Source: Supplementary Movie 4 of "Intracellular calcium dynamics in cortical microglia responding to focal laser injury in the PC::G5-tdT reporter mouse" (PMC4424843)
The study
The authors use two-photon microscopy through a cranial window in anaesthetised adult mice to follow microglia, the brain's resident immune cells, in superficial cortex. They injure a tiny spot with the laser and record cell movement and calcium, with or without inflammation elsewhere in the body.

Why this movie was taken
It belongs to the inflammation experiments. An Aif1(Iba1)-IRES-Cre; PC::G5-tdT mouse received LPS, a bacterial cell-wall component, under the skin of the lower lip, apparently 24 h before imaging. Single overlay panel: red should be tdTomato (constant cell marker), green GCaMP5G (brighter when calcium rises), yellow both signals. The paper says a laser injury appears as a bright autofluorescent sphere 10–15 µm across; no label marks it here. Sessions usually lasted 20 min at 8 s per frame; this file's exact timing and scale are not given.

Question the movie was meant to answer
How do microglia look and behave around a focal laser injury at this time after LPS, and does their calcium signal change?

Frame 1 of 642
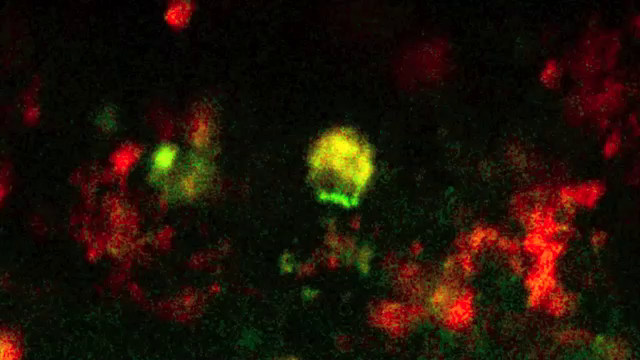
Microglia, the resident immune cells of the cortex, normally hold a small soma in place and sweep the tissue with fine, constantly remodelled processes. When a neighbour is damaged, leaked ATP acts on their purinergic receptors: P2Y12 steers processes toward the source, and receptor-driven store release or channel entry can raise cytosolic calcium. Here Iba1-driven Cre makes these cells express tdTomato, which shows their shape, and GCaMP5G, which reports calcium. The test is whether LPS given at the periphery, apparently a day earlier, has changed how they move and signal around a focal burn.

The central sphere, bright in both channels, is probably that burn, already made: damaged tissue autofluoresces broadly, so its signal should not be read as calcium. The thin arc along one edge, bright only in the GCaMP channel, could be autofluorescent debris or a calcium-rich process touching it.

The surrounding microglia look thick and clumped, with stout, short branches, as expected of LPS-primed cells, though one optical plane can hide fine processes. Most show strong tdTomato and little GCaMP5G, so their calcium is probably low. One compact GCaMP-bright spot beside a cell cluster may be a local calcium rise or autofluorescence; only a change over time would separate them. No process ring yet clearly encloses the sphere.

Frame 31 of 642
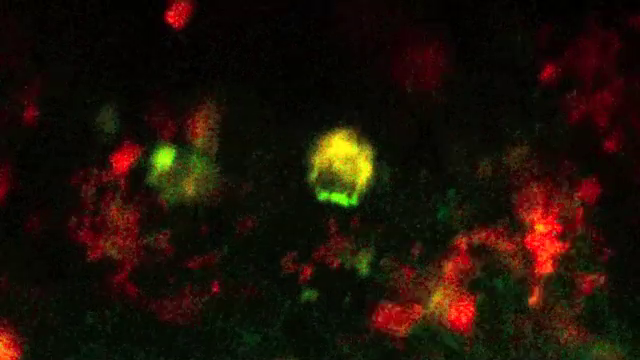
The large microglial cell beside the burn is remodelling its stout branches, so these LPS-exposed cells are still motile. Its lower foot first swings out and curls away from the burn, then shrinks until only a thin stalk remains. The upper arm on the far side thins until its tip looks like a separate bulb, probably still joined by a neck too fine or out of plane to see. Neighbouring somata hold steady, which argues against a focus shift. Actin turnover with membrane withdrawal is the likely cause. The losses are mainly on the side away from the burn, which could be early polarisation, but no branch has yet grown toward it, so ordinary surveillance fits equally well.

The remodelling cell shows no clear GCaMP5G rise, so this movement goes on without a detectable calcium transient. The compact GCaMP-bright spot and the arc on the sphere barely change, which favours autofluorescence, although sustained high calcium remains possible. Small process fragments nearest the burn rearrange without enclosing it.

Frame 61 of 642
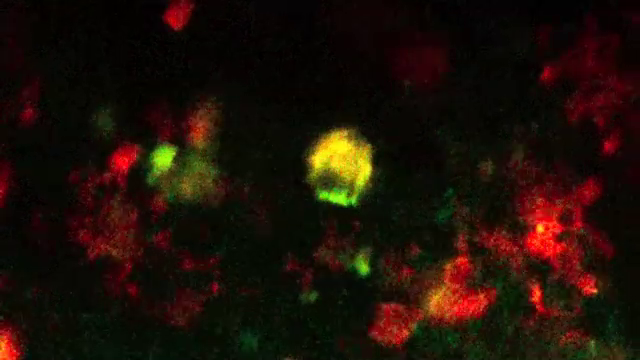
The LPS-exposed microglia keep trading branches, but still without directing them at the burn. The arched process running from the large cell toward its lower neighbour breaks up and withdraws early, leaving a gap and a short, thin spike on the neighbour. That neighbour's blunt foot lengthens away from the burn, then, more abruptly, spreads sideways toward the large cell. Rapid local actin assembly on one side with retraction on the other would explain this. The bulb on the large cell's far arm is again visibly joined to the soma, supporting the earlier idea of a hidden neck, and a fine strand now reaches a lower tip on that side. Together, these changes weaken the case for early polarisation.

No clear somatic GCaMP5G rise accompanies this. A small spot below the burn starts to brighten early and keeps climbing, by about 70% in the GCaMP channel, but tdTomato there rises by about half as well. More material entering the plane therefore explains it better than calcium alone. The sphere remains unenclosed.

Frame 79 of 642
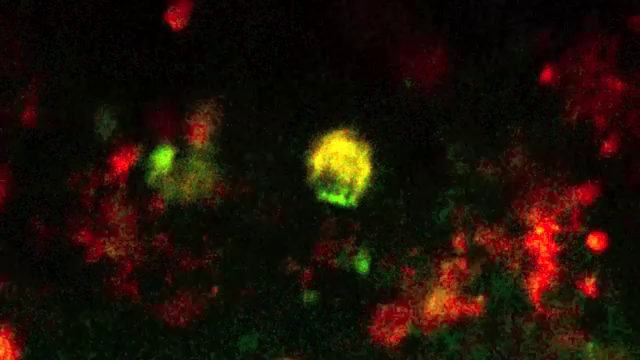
The large microglial cell beside the burn now builds a stout lower branch. A lobe pushes out of the soma toward a strand that had looked isolated, meets it partway through the interval, then thickens into one column. The diffuse signal around the soma shrinks as the column fills, so cytoplasm is probably flowing into a process supported by new actin. The strand may always have been joined by a thin, out-of-plane neck.

The column runs past the burn, not toward it. Meanwhile the neighbour's sideways foot thins and shortens, undoing its recent spread, as expected of exploratory extension and retraction.

On the large cell's far side, a thin, curved arm that was visible through most of the interval fades along its length while tdTomato gathers in a small tailed blob, which rounds up into a bright bulb in the last scan. The arm has probably collapsed into a terminal bulb, as retracting processes can; its link to the soma is no longer visible.

GCaMP5G does not clearly rise in the growing column, so this extension needs no detectable calcium transient. The spot below the burn dims in both channels, tdTomato more than GCaMP5G, which fits material leaving the plane.

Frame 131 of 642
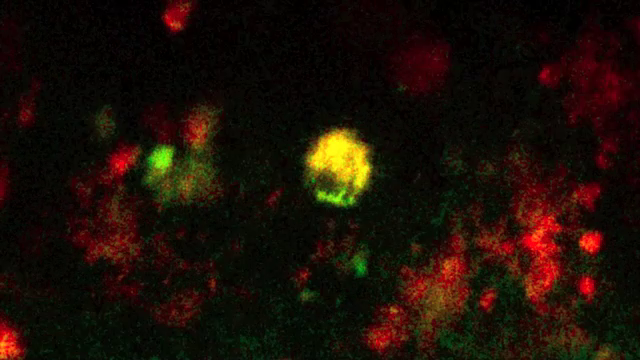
The smaller neighbour of the large microglial cell reallocates its branches, so these LPS-exposed cells still explore locally rather than converge on the burn. Its sideways foot finishes withdrawing early, leaving only a faint remnant, while its upper arm fills and lengthens toward the large cell, nearly restoring the arch lost earlier. This is probably membrane and cytoplasm moving from a collapsing branch into one supported by fresh actin. The arm and cell body later turn broad and diffuse, and a small separate tdTomato spot appears between the cells. The spot may be a process tip crossing the plane, as no connection is visible.

The large cell keeps its column, which broadens and bends at its lower end, so that branch is more stable than the foot. The round bulb on its far side also persists, arguing against something merely passing through.

GCaMP5G shows no clear transient in either cell during this remodelling. The spot below the burn keeps its GCaMP-channel signal while its tdTomato falls by about half. The two signals have come apart, so the spot is not simply a labelled process changing focus; autofluorescent material or a calcium-rich remnant fits better. No process encloses the burn.

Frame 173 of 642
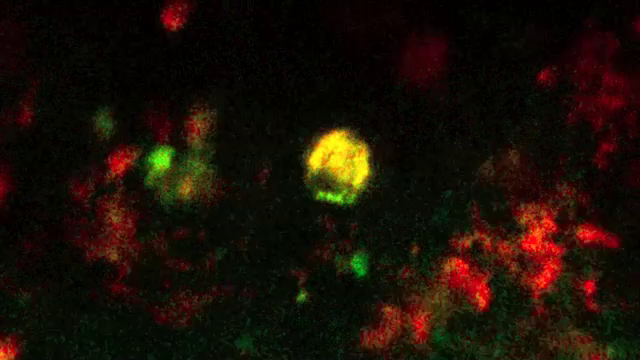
The smaller neighbour of the large microglial cell first sends a short lobe out on its burn-facing side, then gives it up for a stout branch toward the large cell. As its body turns diffuse, tdTomato on the burn-facing flank more than doubles, holds for about three scans and fades without nearing the burn. A second lobe emerges on the opposite flank as the first declines, swells quickly into a bright foot, and finally joins the upper arm as one thick, bent process. Cytoplasm is probably drawn from one actin-supported protrusion into the other. The brief burn-facing lobe could be an abortive response, but a single bout that is not sustained fits undirected probing as well. The isolated spot fades before the foot fills, so the two may be unrelated.

The large cell keeps its column, while its arm toward the neighbour extends into a slender branch and the haze above its soma thins. Late on, the bulb on its far side stretches outward, which fits a living process better than inert debris.

GCaMP5G shows no clear rise in either lobe, and the bright spots near the burn remain steady. The burn is still not enclosed.

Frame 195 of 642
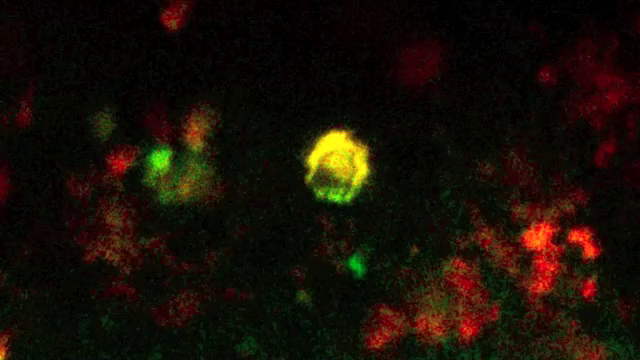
The smaller neighbour of the large microglial cell keeps cycling its new foot, so these LPS-exposed cells still probe locally. The foot first shortens, then quickly re-extends and swells away from the burn, before losing its sharp outline as tdTomato spreads across the formerly emptied cell body. Cytoplasm is probably shuttling between body and foot as actin support is built and lost.

On the large cell's far side, the outstretched bulb pulls in its tip early and bends into a hook, which strengthens the case for a living process. The column's lower tail grows briefly, then withdraws.

Late and abruptly, the large cell looks more compact as its upper lobes and its arm toward the neighbour fade. The burn turns slightly more ring-like at the same moment, but distant cells stay as sharp as before, so a shift of the whole focal plane is unlikely. Retraction of the lobes is the simpler reading, though a small local tilt cannot be excluded and processes wrapping the burn cannot be assumed. The thicker GCaMP-channel arc carries the same doubt, and no clear somatic calcium transient appears.

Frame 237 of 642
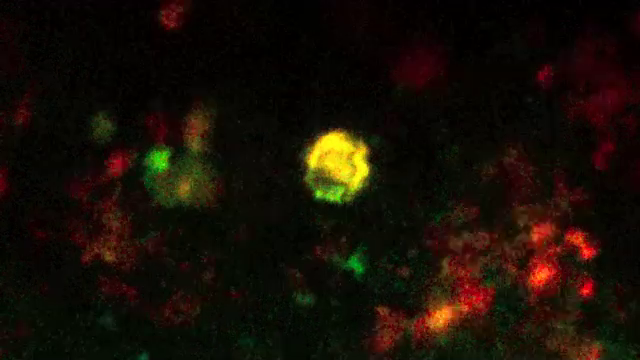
The smaller neighbour of the large microglial cell rebuilds its body-and-foot arrangement once more, so local probing continues without recruitment to the burn. Its diffuse body first clears as tdTomato gathers in a compact lower foot; later, and faster, the foot reshapes into a thick oblique bar slanting up toward the large cell. Cytoplasm is probably streaming back out of the foot along a new actin-supported axis.

At the end, tdTomato floods the bar's base first with little change in GCaMP5G; over the next few scans GCaMP5G there rises about 1.7-fold while tdTomato gains only about 15%. Arriving cytoplasm alone should raise both together, so this is the best candidate so far for a calcium rise in a microglial cell body. An earlier brightening at the same place rose in both channels and faded, so it needed no calcium change. Autofluorescent material moving into the base remains possible.

The large cell's soma lobe dims as its column rounds up and a narrow waist forms between them, probably from cytoplasm redistributing or the waist leaving the plane. Its hooked far-side process persists. The burn's interior partly refills, so its ring-like look was reversible, which argues against processes wrapping it.

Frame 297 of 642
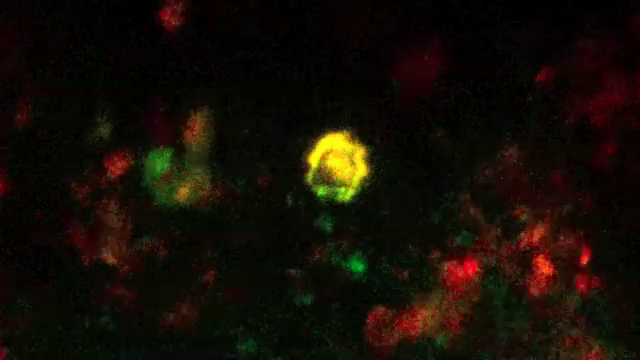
The smaller neighbour of the large microglial cell disperses its bar and then builds another foot, so this LPS-exposed cell is still probing locally rather than moving toward the burn. The bar's upper part first lifts away from the base as an upright lobe, rounds up, then spreads into a broad, dim body for much of the interval. Late and quickly, tdTomato gathers again in a compact lobe facing the large cell, probably cytoplasm refilling an actin-supported protrusion.

The GCaMP5G shift at the bar's base fades more slowly than tdTomato there, then disperses. This fits a brief somatic calcium rise, but overlapping autofluorescent material could mimic it. Midway, the large cell's column gives a second candidate: its GCaMP5G roughly doubles over several scans, holds, then drops by almost half from one scan to the next. tdTomato there is near the top of the display range, so calcium cannot be cleanly separated from cytoplasm packing into the column.

The large cell's soma and column briefly fill the waist between them, separate again and finally dim, while its far-side hook thins to a short spike. The burn turns ring-like again at the end, so focus may contribute. The compact GCaMP-bright spot on the burn's other side gradually fades and blurs, though defocus could explain this. No process encloses the burn.

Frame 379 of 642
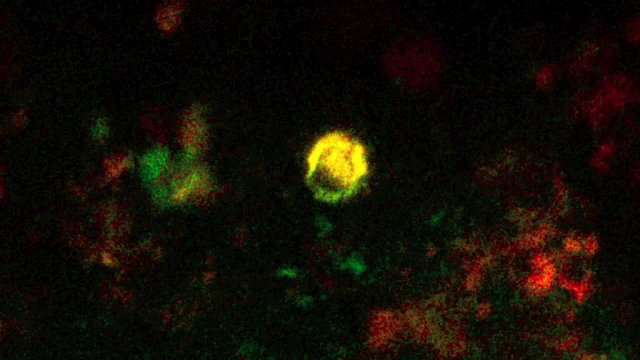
The smaller neighbour of the large microglial cell cycles from collapse to reach and back, so the LPS-exposed cells still trade contacts with each other rather than approach the burn. Early and quickly, its lobe facing the large cell disappears as tdTomato concentrates in a rounded body. This then spreads into an oblique bar that meets the large cell's arm, re-forming the arch between them. The arch holds briefly, sags and breaks into diffuse fragments, while a small foot appears beneath it and fades. Cytoplasm is probably moving between body and actin-supported branches; true contact between the cells cannot be resolved.

The large cell's column endures, and its far-side process re-brightens and splits into two stubs. The burn stays ring-like and steady through most of this, making focus shift a weaker explanation.

GCaMP5G rises again at the neighbour's base, but tdTomato rises with it at first, so concentrated cytoplasm could explain the signal. The GCaMP-bright spot on the burn's far side persists, and the burn remains unenclosed.

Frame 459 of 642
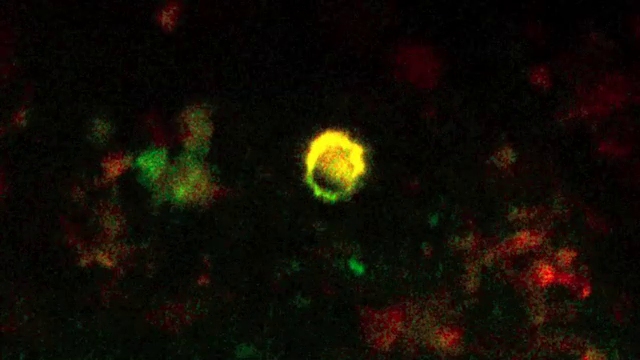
The smaller neighbour of the large microglial cell reaches out again, so these LPS-exposed cells still probe each other's territory rather than the burn. Early on, a tdTomato-rich foot swells on the side facing the large cell. It elongates upward until it appears to meet that cell's arm as one bent process, then quickly separates and shrinks to a low lobe. Actin-supported extension followed by withdrawal would explain this, though true contact remains unresolved.

The large cell's column proves less stable than I suggested: it spreads out early, then late in the interval tdTomato concentrates again and joins the lower far-side stub. Meanwhile the upper stub tilts inward and shrinks, probably as cytoplasm shifts between branches.

GCaMP5G shows no clear transient in either cell body. At the burn-facing tip of the large cell's arm, a small spot nearly doubles in GCaMP5G for about two scans while the foot swells, then fades; tdTomato rises there too, so a local calcium rise is only one reading. Across the burn, the GCaMP-bright cluster gains prominence partly because tdTomato beside it fades, so this is weak evidence for rising calcium. The spot below the burn sharpens and persists, still consistent with autofluorescence. The burn holds steady, making a large focus shift unlikely, and remains unenclosed.

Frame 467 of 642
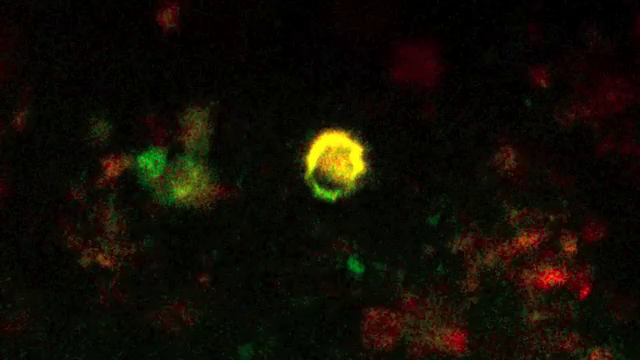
The large microglial cell breaks the link it had just made with its far-side tip, so this LPS-exposed cell is still remodelling locally. Over two quick steps, the bright column fills into a thicker lobe lying lengthwise, while the bridge to the lower stub dims and the tip is left looking separate. Cytoplasm may be draining back from a thin neck as its actin support fails, though a neck leaving the optical plane would look the same. The upper stub swings more upright. A faint tdTomato patch then appears farther out, perhaps a process entering the plane, with no visible connection to the cell.

The smaller neighbour changes little: its low lobe stays bright and sends no new branch upward. GCaMP5G shows no clear rise in either cell, so the reshaping again lacks a detectable transient. The burn holds its shape, which argues against a large focus shift, and no process has grown toward it.

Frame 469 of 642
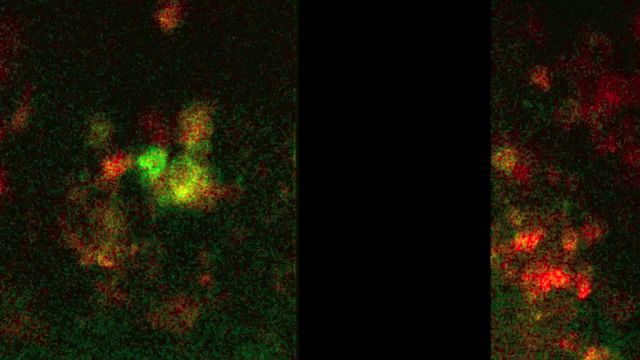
The microglia that can still be seen keep their arrangement from one scan to the next, so no biological response can be claimed. A sharp-edged strip with no signal now hides the burn, the large cell's smaller neighbour and the GCaMP-bright spot below the burn. Tissue could not vanish this way; detector blanking or masking is likely. Whether it coincides with another laser exposure cannot be told, and process convergence on the burn cannot be judged here.

The large cell keeps its soma lobe, lengthwise column and separate far-side tip, which suggests that the recent break persists.

On the burn's other side, the compact GCaMP-bright spot and the adjoining cell cluster brighten abruptly, but tdTomato strengthens there too and empty background rises with them. Visible structures brighten by a roughly common factor, about 1.5 in the GCaMP channel and 1.8 in tdTomato, on top of a raised floor. That is what a change in detection gain or display scaling would do, and not what a shared calcium wave would do, since tdTomato does not report calcium. A smaller local GCaMP5G rise could be hidden beneath it, so intensities from here should not be compared directly with earlier ones.

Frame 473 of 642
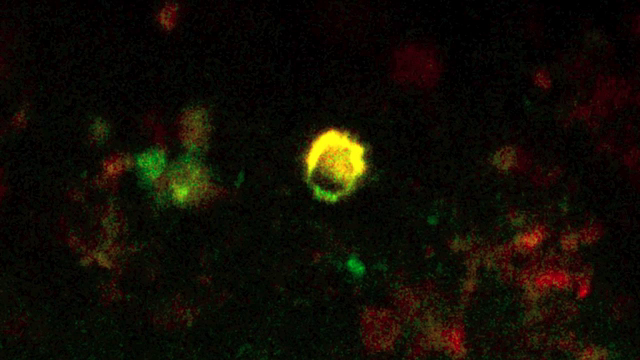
The microglia come through the blanked interval with their arrangement largely intact, so it reveals no rapid response to the burn. Once the strip clears, the burn again shows a bright rim in both channels with its GCaMP-channel arc, no second lesion is visible, and no process encloses it. Re-exposure of the same spot cannot be excluded, but no microglial recruitment has followed so far.

The large cell retains its soma lobe and lengthwise column, and its far-side tip still lies close to the column without a clearly resolved link. The smaller neighbour shows a tdTomato-rich low lobe beside a dim, diffuse body, much as before the gap, and sends no obvious branch toward the burn.

Across the burn, the GCaMP-bright spot and adjoining cluster dim together with tdTomato and the background. This supports the earlier display explanation: hiding the very bright burn probably rescaled the rest, so the apparent surge was not a calcium wave. The spot below the burn persists, which still fits autofluorescence or sustained high calcium.

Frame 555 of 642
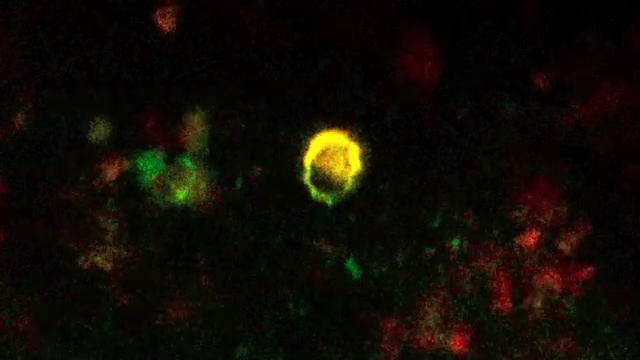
The smaller neighbour of the large microglial cell reaches out again, so local probing continues after the blanked interval without recruitment to the burn. Its low lobe brightens, then quickly lengthens into an oblique, tdTomato-rich bar. The bar gives way to a compact foot farther toward the large cell, which persists before thinning to a narrow stalk as the low lobe refills. Cytoplasm may be moving into an actin-supported extension and draining back, though the foot could instead belong to the large cell.

Early on, a second, narrower strip blanks for one scan between the burn and the far-side cluster. This time the burn stays in view, and it and its surroundings are unaltered when the strip clears, so there is again no sign of a new lesion.

The large cell's lengthwise column disperses early, and its far-side tip briefly becomes a compact cluster before breaking up. Beside its soma, a dim tdTomato patch replaces a small mixed-signal spot and drifts slowly toward the cell, perhaps a partly out-of-plane process or soma.

GCaMP5G shows no clear rise in the moving foot. At the burn-facing tip of the large cell's arm, the spot that flickered earlier brightens again, weakly after the blanking and more strongly at the end, now with little tdTomato. Recurrence at one place makes local calcium rises in a process more plausible than drifting debris, though a fixed autofluorescent granule moving through focus could do the same. No process encloses the burn.

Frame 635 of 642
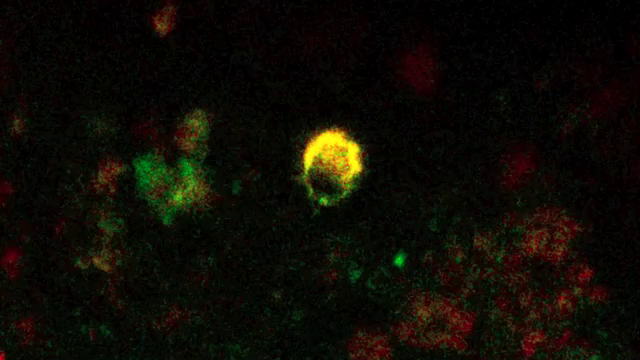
The large microglial cell and its smaller neighbour lose their sharp branches, so local remodelling ends the interval in dispersal, with no move on the burn. The narrow stalk tilts and thickens early, then its tdTomato gathers at the tip away from the burn before thinning and breaking up. The large cell's bright lobe fades midway, and both cells become broad, dim patches. Actin-supported branches may be collapsing and their cytoplasm spreading; local defocus remains possible, although more distant cells change little. The dim patch beside the large cell moves away, reversing its earlier drift, so it is probably a separate process or cell.

The neighbour's body brightens briefly twice, early and late, but tdTomato and GCaMP5G rise together, so cytoplasm gathering there explains it without calcium. The GCaMP5G spot at the large cell's arm tip stays bright for one more scan, then fades, with only a weak later return. The spot below the burn fades, and another flares abruptly nearby without matching tdTomato, perhaps a local calcium rise in a fine process or moving autofluorescent material. Across the burn, the GCaMP-bright cluster extends a small lobe late, which favours a living cell over inert debris. The burn remains unenclosed.

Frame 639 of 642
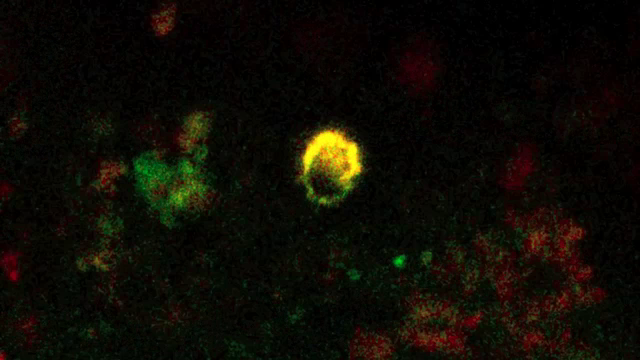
The large microglial cell and its smaller neighbour begin to regain structure, which makes the dispersal just described look more like another turn of local remodelling than lasting collapse. The large cell's broad patch gathers into a few tdTomato-rich lobes, while the neighbour flattens into a band with a bright tip toward the large cell. Cytoplasm may be draining into newly supported branches, but a change this quick and shared by both cells could also be a slight local focus change. Neither cell extends toward the burn.

The GCaMP-bright spot that flared nearby persists, somewhat smaller and still without tdTomato, so it is not a single-frame flicker; calcium and autofluorescence remain unresolved. A fainter mixed-signal spot appears beside it, perhaps a process tip entering the plane. Across the burn, the GCaMP-bright cluster keeps its place with little change in brightness, so no new calcium rise is evident there. The burn stays unenclosed.

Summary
Microglia survey cortex by extending and withdrawing actin-supported processes. Damage signals such as ATP, known from other work, can steer those processes and raise calcium. The file holds 153 distinct images, matching a 20 min session at 8 s per image, so one file frame is probably about 2 s.

The burn is already present at frame 1. Through frame 297, the large cell and its smaller neighbour repeatedly build, fill and withdraw stout branches, while the somata of several distant cells stay put. The neighbour once puts a short lobe out on its burn-facing side (about 145–160) but gives it up within roughly half a minute. Between 297 and 379 the two cells briefly re-form an arch between them, and further reach-and-retract cycles follow to 467. Two one-scan blank strips (469–471 over the burn, 481–483 beside it) leave the arrangement largely unchanged. Probing resumes to 555, both cells disperse by 635 and partly regain structure by 639.

No process visibly encloses the burn, which goes from mostly filled to ring-like. tdTomato around the two cells falls by roughly two thirds, so bleaching or slow focus drift probably contributes to late changes. GCaMP5G shows only ambiguous local changes.

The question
This movie answers partly. After LPS, these microglia look clumped and stout-branched, and remain motile (frames 1, 131, 297), but none converges on the burn by 639, and tdTomato in the rings around it never rises lastingly. In two other movies of this study the same measure does catch a front of processes closing on the burn within the recording, so its absence here is not simply a failure to detect it.

Calcium is less clear. The best somatic candidate is at the smaller neighbour's base (237–253), where GCaMP5G rose 1.7-fold after tdTomato had nearly levelled off; its later recurrence rose with tdTomato. The large cell's column doubled its GCaMP5G at about 265–283, but tdTomato was near display saturation. The surge at 469 is display rescaling or gain, since both channels and the background rose together. GCaMP-bright spots near the burn could be calcium or autofluorescence. A review describing these experiments reports that calcium activity fell, and responses to laser lesions became low to undetectable, once microglia turned ameboid, typically 24 h after LPS [PMC5713335]; this movie is compatible with that. With no visible pre-injury baseline, no untreated control in the same field and one optical plane, it cannot show that LPS caused the poor recruitment or altered calcium signalling.

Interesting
1. The two cells repeatedly probe the space between them (frames 61–555). This could be negotiation of a territorial border, or one cell's branches passing through the plane. Moderately sure of the movement, unsure of contact. Test with sparse multicolour labelling and fast volumetric imaging.

2. The cluster across the burn changes from a compact GCaMP-bright spot (frame 1) to a broader GCaMP-rich patch (frame 639). Its total GCaMP signal stays nearly flat while tdTomato halves, so much of the apparent change is unmasking as tdTomato fades. Low confidence in calcium. Test with single-channel ratios, spectral or lifetime imaging, Cre-negative controls and calcium chelation.

3. GCaMP-channel spots near the burn behave differently. The one below it loses nearly all its tdTomato by about 200 while staying bright, which leans toward autofluorescent debris or lipofuscin. The one at the large cell's arm tip brightens repeatedly in one place for a few scans each time (about 400, 497, 555), which leans toward local calcium rises in a process. Both with low confidence. Test by burning reporter-negative mice and by blocking P2Y receptors in reporter mice.

